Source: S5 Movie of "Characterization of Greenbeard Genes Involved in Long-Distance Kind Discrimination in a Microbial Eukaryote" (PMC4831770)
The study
The authors use wild isolates and engineered strains of the filamentous fungus Neurospora crassa to ask whether germinated asexual spores (germlings) of different genetic backgrounds interact with each other, and what the genes doc-1 and doc-2 do in this.

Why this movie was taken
It follows a signalling protein in a germling close to a germling of a different strain. One germling lacks doc-1 and doc-2 (Δdoc-1 Δdoc-2, made in the laboratory strain background) and expresses MAK-2-GFP (green), a tagged MAP kinase. The other is the wild isolate JW262, which carries no GFP according to the design. Left panel: transmitted light, showing both germlings. Right panel: GFP fluorescence of the same field. The printed clock runs from 00:00 to 20:00 min over 41 frames, about 30 s apart. The scale bar is in the right panel; its length is not stated for this movie (10 µm in the paper's related figures).

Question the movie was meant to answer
Where is MAK-2-GFP in the mutant germling over time, and how do the two germlings grow relative to each other?

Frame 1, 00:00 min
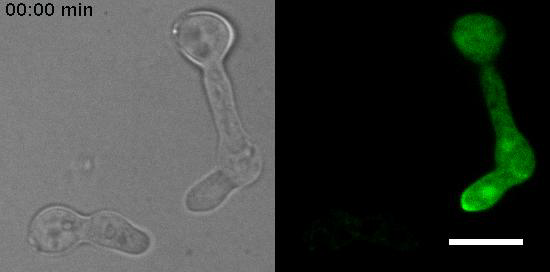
Two germinated asexual spores of *Neurospora crassa* lie close together, each a rounded conidium with a germ tube that extends by polarized secretion at its tip. In other work, genetically alike germlings attract each other and fuse: the MAP kinase MAK-2 and the protein SO alternate at the two facing tips every few minutes, as if the cells take turns sending and receiving a signal that is still unidentified. Wild isolates vary in whom they respond to, and the experiment asks whether a germling without DOC-1 and DOC-2 can engage JW262, a strain of different background.

The mutant already has MAK-2-GFP concentrated in a thin cortical cap at its tip, strongest on the side nearer JW262, over a cytoplasmic pool that fills the tube and spore. The rounder bright patches behind the tip and near the bend are probably nuclei, where MAK-2 is also known to reside. The mutant's tube bends sharply so that its tip points toward JW262, which suggests it turned earlier, though one frame cannot show that. JW262 is almost dark, as expected without GFP, so its own MAK-2 cannot be followed. Its short tube also extends toward the mutant's side, and a clear gap separates the tips. Whether the cap pulses must come from later frames.

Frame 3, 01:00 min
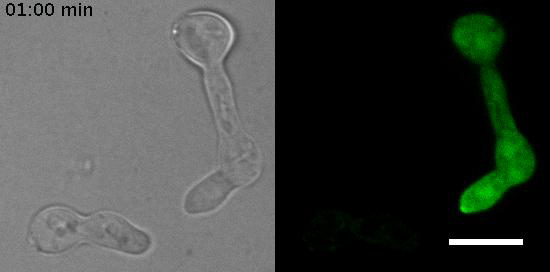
The mutant is withdrawing MAK-2 from most of its tip cortex while keeping it at one small spot. The cap that lined the whole apex has shrunk over this minute to a bright point at the corner nearest JW262, with the flanks fading steadily. The cytoplasmic pool dims much less, so bleaching alone is an unlikely cause, though a slight focus shift could contribute. MAK-2 probably leaves the membrane for the cytosol. This could be the falling phase of a pulse, or a narrowing of the signalling zone; only a return of the cap would show a pulse.

The tip also pushes slightly forward and becomes more pointed at that same corner, so secretion is probably focused where MAK-2 remains, aiming growth toward JW262. JW262's organelles shift inside its spore and tube, but its tip does not measurably advance, so the small closing of the gap comes from the mutant.

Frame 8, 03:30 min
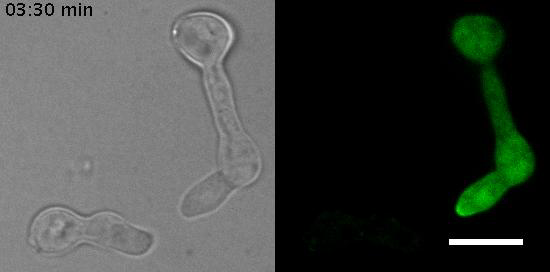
The mutant keeps growing toward JW262 while holding MAK-2 low at its tip cortex. The full cap has not returned: a small patch persists at the leading corner, flickering in brightness, and by 03:30 it is a fainter, slightly broader rim. In compatible pairs, MAK-2 and SO typically swap at a tip every three to six minutes, so this could be the trough of a pulse, but a steadily weak signal would look the same so far.

The tip nonetheless advances, by about 6% of the scale bar, along the line it already held. Polarized secretion therefore does not need a full MAK-2 cap; the remaining patch may mark the growth axis, or other polarity machinery may maintain it. The brighter patch behind the apex, probably a nucleus, persists, so the loss is mainly cortical.

JW262 now grows too. Its apex moves toward the mutant by about 5% of the scale bar and begins to form a corner on the side facing its neighbour, so both cells narrow the gap. Growth that shifts to the facing side suggests that JW262 senses the mutant, though its short tube already pointed partly that way.

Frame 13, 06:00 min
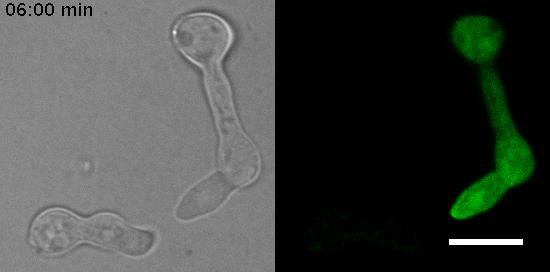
The mutant recruits MAK-2 back to its tip and then releases it, which favours a pulse over the steadily weak signal left open earlier. The rim facing JW262 brightens by 04:00, becomes a compact, strong patch at the leading corner around 04:30, then shrinks until almost no cortical enrichment remains at 06:00. This peak comes about four and a half minutes after the cap seen at the start. In compatible pairs the two cells swap roles about every four minutes, so a full cycle at one tip takes about eight [PMC4238974], although three to five has also been reported [PMC4239118]. The mutant may thus be cycling faster than usual, but two maxima do not yet prove an oscillation.

The probable nucleus behind the tip brightens and dims at about the same time. MAK-2 has been seen to build up in nuclei during the presumed receiving phase in hyphae [PMC4239118], so it may be changing in both places together, though a focus shift could contribute. Bleaching cannot explain the rise.

The tip advances by 8–9% of the scale bar, fastest around 04:00 to 04:30 and slower near 06:00. Growth thus continues through high and low tip MAK-2, but not at a constant rate. JW262 extends by only a few percent of the bar, yet the corner of its apex facing the mutant sharpens, as if its growth site were turning. Whether JW262 signals in alternation cannot be seen here.

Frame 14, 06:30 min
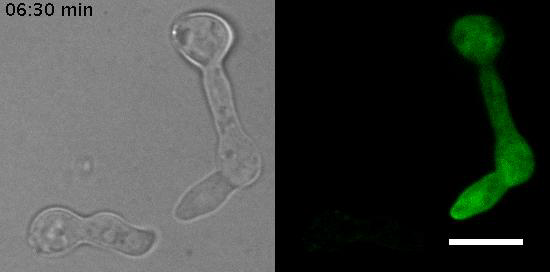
The mutant stays in the low phase of its tip MAK-2 cycle. Over these 30 seconds the cortex at the tip keeps only a faint enrichment, with a hint of a brighter rim on the leading edge that is no larger than the earlier flicker, so it cannot yet be called a new recruitment. If the roughly four-and-a-half-minute spacing of the first two maxima holds, the next peak would be due near 09:00, which makes a trough now consistent with a pulse but not proof of one.

MAK-2 in the cytoplasm of the spore, tube and bend stays about level, so the protein remains available for the tip to recruit again. The probable nucleus behind the tip also persists, a little diffuse.

Neither tip advances measurably, which is expected for so short an interval given the mutant's slow growth. Organelles keep shifting inside both cells, so both are still active.

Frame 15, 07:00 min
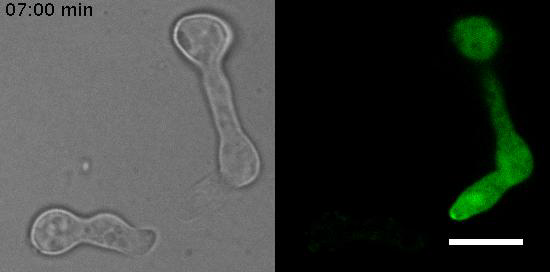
The mutant may be starting to recruit MAK-2 to its tip again, but this interval cannot settle it. A small, bright patch appears at the leading corner nearest JW262, where the cortex was only faintly enriched at 06:30, and the probable nucleus behind the tip also looks brighter. The focal plane shifted at the same time: the mutant's tip segment almost loses its outline in transmitted light, and the neck below its spore thins and dims in fluorescence. The joint brightening of patch and nucleus could therefore come partly from a different optical section.

If the recruitment is real, it comes about two and a half minutes after the 04:30 peak, earlier than the next peak I projected near 09:00. It could be an early rise or a brief flicker; sustained growth of the patch would favour a rise.

MAK-2 still returns to the same corner, so the mutant's polarity axis toward JW262 appears stable. Neither tip advances measurably.

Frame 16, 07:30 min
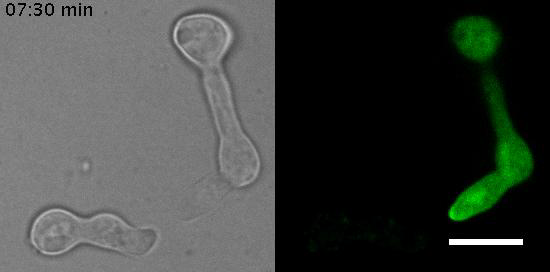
The mutant keeps MAK-2 at its tip for a second consecutive frame, which tips the balance slightly toward an early rise and away from the brief flicker left open at 07:00. The small patch at the leading corner has spread into a broader, thinner rim along the apex facing JW262, but its brightest point is no brighter than before. MAK-2 is probably being recruited over a wider stretch of cortex, although the same amount redistributed would look similar.

The probable nucleus behind the tip stays about as bright as at 07:00, so nuclear MAK-2 is not visibly rising with the rim in this step. A brighter streak, perhaps another nucleus or a denser patch of cytoplasm, emerges on the inner side of the bend. The tip segment is still poorly focused in transmitted light, so a nucleus drifting into the optical section could explain the streak.

Neither tip advances measurably, while JW262's organelles keep rearranging. The mutant's signalling zone therefore changes faster than its growth.

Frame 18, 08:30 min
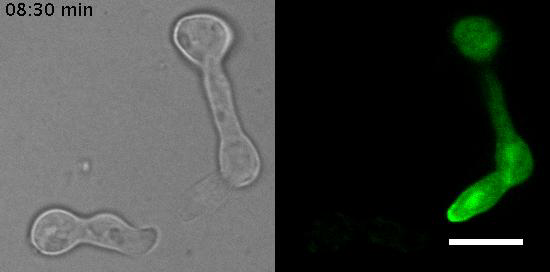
The mutant is now clearly recruiting MAK-2 to its tip, which supports the early rise proposed at 07:00 over a brief flicker. The apical rim brightens and thickens in two successive steps, at 08:00 and 08:30, into a continuous cap strongest on the apex facing JW262. It is still rising close to the peak projected near 09:00, so a recurring pulse is more likely, though the maximum has yet to be seen.

The probable nucleus behind the tip becomes brighter and sharper at 08:30, and the streak at the bend brightens into two patches, possibly further nuclei. MAK-2 may enter nuclei as it gathers at the cortex. The whole tip segment also brightens somewhat in that frame, so focus could contribute, but the spore stays level.

The mutant's tip moves forward by about 3% of the scale bar. JW262 advances by nearly as much, and its apex now hooks clearly out of its old axis toward the mutant. That turn is a positive growth response, since a tube merely elongating would have kept its line. Both cells are therefore homing, and the rise in tip MAK-2 brings no obvious growth burst so far.

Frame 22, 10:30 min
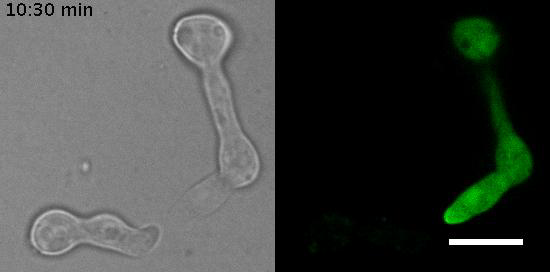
The mutant passes a third maximum of tip MAK-2 and begins to release it, which makes a repeating pulse the best reading. The cap stays strong through 09:00, contracts to a compact patch at the leading corner by 09:30, and fades by 10:30 to a thin, weaker rim facing JW262. The peak falls near 09:00, about four and a half minutes after the last, although the first maximum may have begun before recording. The order also repeats: a broad cap narrows to the same corner before it fades.

The probable nucleus and the patches at the bend dim from 09:00 onward, again roughly in step with the tip. MAK-2 may therefore cycle in both places, although nuclei drifting out of the optical section remain possible.

The mutant's tip advances by about 5% of the scale bar, still toward JW262. JW262's hooked apex extends by about 4% toward the mutant, so the approach is mutual and nearly equal. Whether JW262 signals in return remains unseen.

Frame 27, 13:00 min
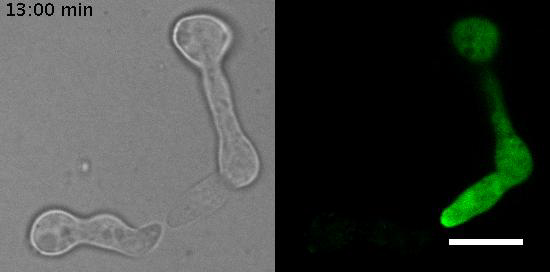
The mutant recruits MAK-2 to its tip for another pulse, after a trough shallower than the one near 06:00. The cortex keeps a modest enrichment through 11:30, including a brief compact patch at 11:00. The rim facing JW262 then strengthens abruptly into a strong cap at 12:00, is at its brightest around 12:30, and is only slightly weaker at the very apex at 13:00. The maximum comes a little before the 13:30 the previous spacing predicted, which still fits a regular oscillation of about four minutes, although most of its fall has yet to be seen.

The probable nucleus and the patch near the bend brighten by 12:30, so nuclear MAK-2 again peaks with the cap. By 13:00 the nucleus is more diffuse while the tip remains strong, so the two may not be tightly coupled, though the tip segment's focus also changes.

The mutant advances by roughly 6% of the scale bar and JW262's apex by about 5%. The two tips are now separated by only a narrow gap, with no contact visible. Their meeting course, with JW262's apex turned out of its original axis, suggests mutual attraction, but JW262's own signalling remains unseen.

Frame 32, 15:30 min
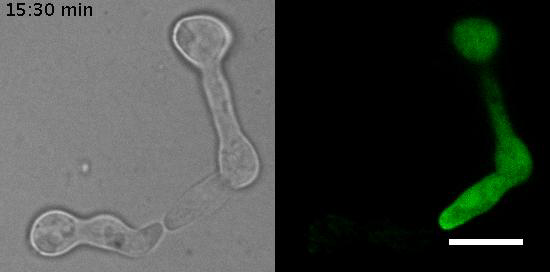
The mutant releases most of the MAK-2 from its tip after the fourth maximum, supplying the fall that was missing at 13:00. The cap keeps a bright patch at the leading corner at 13:30, weakens by 14:00 to a modest rim, and is thin at 15:00 and 15:30. The maxima recur roughly every four to four and a half minutes, so a regular oscillation is well supported. A full cycle at one tip of a compatible pair is usually given as about eight minutes [PMC4238974], so this mutant seems to cycle about twice as fast, although shorter periods have also been reported [PMC4239118].

The probable nucleus behind the tip dims along with the cap. It can still be made out as a rounded body at 15:00 and 15:30, but it is among its faintest so far, which supports nuclear and cortical MAK-2 rising and falling together.

The two tips now meet. Their outlines merge into one bright line by about 14:30, and JW262's tip stops there while the mutant advances by only 3% of the scale bar, slowing throughout. This is probably first contact, though a gap too small to resolve could remain. JW262 stays nearly dark, so there is no sign of cytoplasmic mixing. In compatible pairs, MAK-2 gathers at the contact site on both sides; a lasting patch here would support engagement.

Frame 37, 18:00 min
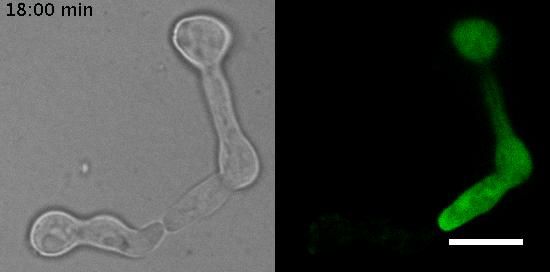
The mutant fails to build a full fifth MAK-2 pulse where its tip abuts JW262. The established rhythm predicts a maximum around 17:00, but the apex only brightens by about a tenth between 16:00 and 18:00, as a diffuse zone instead of a thin cap. That is no more than the flickers seen in earlier troughs and far short of earlier maxima. The probable nucleus brightens slightly near 17:00 too, so a strongly damped pulse is possible. Contact may have ended the tip cycle; a lasting patch at the contact site, as in compatible pairs, has not formed.

The mutant's tip advances by no more than about 1–2% of the scale bar and looks blunter, while JW262's tip holds its place. Growth arrest on contact would explain this and strengthens the case that the cells touch.

The contact itself changes. The bright line between the tips thins steadily from about 16:30 and is faint by 18:00, while the facing ends flatten against each other. The walls are probably being pressed tightly together or remodelled, as happens before fusion in compatible pairs, though focus could contribute. GFP still stops sharply at the contact and JW262 stays nearly dark although its organelles keep moving, so there is no evidence of cytoplasmic mixing.

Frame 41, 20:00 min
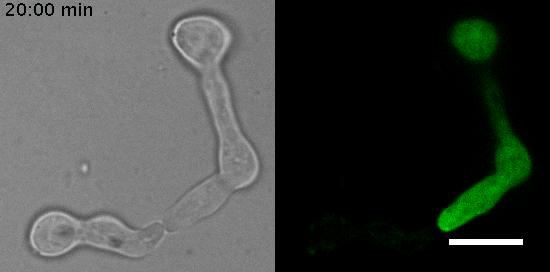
The mutant has lost its MAK-2 cap, and the apex abutting JW262 is now little brighter than the cytoplasm just behind it. The diffuse zone of 18:00 weakens to the level of earlier troughs by 19:00 and stays there, with only a faint remnant at the very end at 20:00. MAK-2 is therefore neither clearly pulsing nor held at the contact site, as it would be in compatible pairs; an amount too small to resolve, or later accumulation, remains possible.

The probable nucleus behind the tip blends into an evenly bright tip segment by 19:00. MAK-2 may have left it, or it may have moved out of focus.

Neither tip advances measurably, consistent with growth arrest on contact. The bright line that separated the tips disappears across the middle of the contact by 18:30, while the bright corners on either side remain. The two walls may have sealed together or begun to be remodelled, since a general loss of focus should also have blurred the corners, though a local tilt could hide the line. The MAK-2-GFP signal still ends sharply at the contact and JW262 stays nearly dark, so there is no sign of cytoplasmic mixing by 20:00. JW262's organelles keep moving, so it is active.

Overall, the mutant pulsed MAK-2 at its tip while both cells grew to meet, as expected if they engage each other, though JW262's own signalling was never visible.

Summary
*Neurospora* germlings grow by secretion at their tips. In compatible pairs, other work shows MAK-2 and SO alternating at the facing tips as the cells home and fuse. Here the Δdoc-1 Δdoc-2 germling repeatedly gathered MAK-2-GFP at its tip cortex, then released it. Strong phases fell at 00:00 (possibly begun earlier), about 04:30, 09:00 and 12:30, with low phases near 06:00 and 15:00, so the period was roughly four to four and a half minutes. No full pulse followed contact: around 17:00 to 18:00 the apex brightened only weakly, and by 19:00 the cap was gone.

The mutant's tip advanced by about 40% of the scale bar, mostly before 13:00. JW262 grew at the same time, by about 25%, and its apex turned out of its original axis toward the mutant. The tips met at about 14:30 and both then almost stopped. The bright line between them faded from 16:30 and was lost across the contact by 18:30, so the walls may have been pressed together or remodelled. GFP still ended sharply there and JW262 stayed nearly dark, so cytoplasmic mixing was not seen.

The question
The movie answers clearly for this pair. MAK-2-GFP fills the mutant's cytoplasm, probably enters nuclei, and recurrently concentrates at the tip facing JW262: strong at 00:00 and 12:30, low at 06:00, rising at 07:30. Both germlings grow toward each other and meet, the mutant contributing roughly three fifths of the approach.

It answers only partly whether signalling is mutual. JW262's turning tip suggests it responds, but its MAK-2 is unlabelled. MAK-2 was not visibly retained at the contact, and fusion is unresolved. In other work, cells that differ at the doc genes do not reinforce their interaction [PMC6455062], and in the companion movie the laboratory strain avoids a different isolate, JW161. The approach seen here is consistent with loss of doc-1 and doc-2 lifting such a block, but that needs a matched pair in which the laboratory strain keeps both genes and faces JW262.

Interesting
1. The pulses recurred at one tip every four to four and a half minutes. A full cycle at one tip is usually given as about eight minutes [PMC4238974], and in the companion movie of DOC-1-GFP one tip peaks about every ten, although three to five has also been reported [PMC4239118]. The mutant may cycle unusually fast, perhaps because DOC-1 and DOC-2 slow the cycle or because JW262 answers differently. Confidence is moderate for the period in this cell and low for the cause. Measuring the period in many pairs, with and without the doc genes, would test this.

2. The probable nucleus behind the tip brightened with the cap at each maximum (04:30, 08:30, 12:30) and was faint at 06:00 and 15:30. MAK-2 may enter nuclei whenever the cell is in its receiving phase, linking tip signalling to gene expression. Confidence is moderate, because focus and nuclear movement could contribute. Z-stacks with a labelled histone would test this.

3. The mutant advanced during both high and low tip MAK-2, but not evenly: fastest near 04:30 and slowest near 06:00 before contact. Over the later pulses speed did not clearly follow the cap. MAK-2 pulses may steer or communicate more than they drive extension. Confidence is low, because the steps are small. Tracking the tip alongside MAK-2 and a secretory-vesicle marker, in many pairs, would test this.

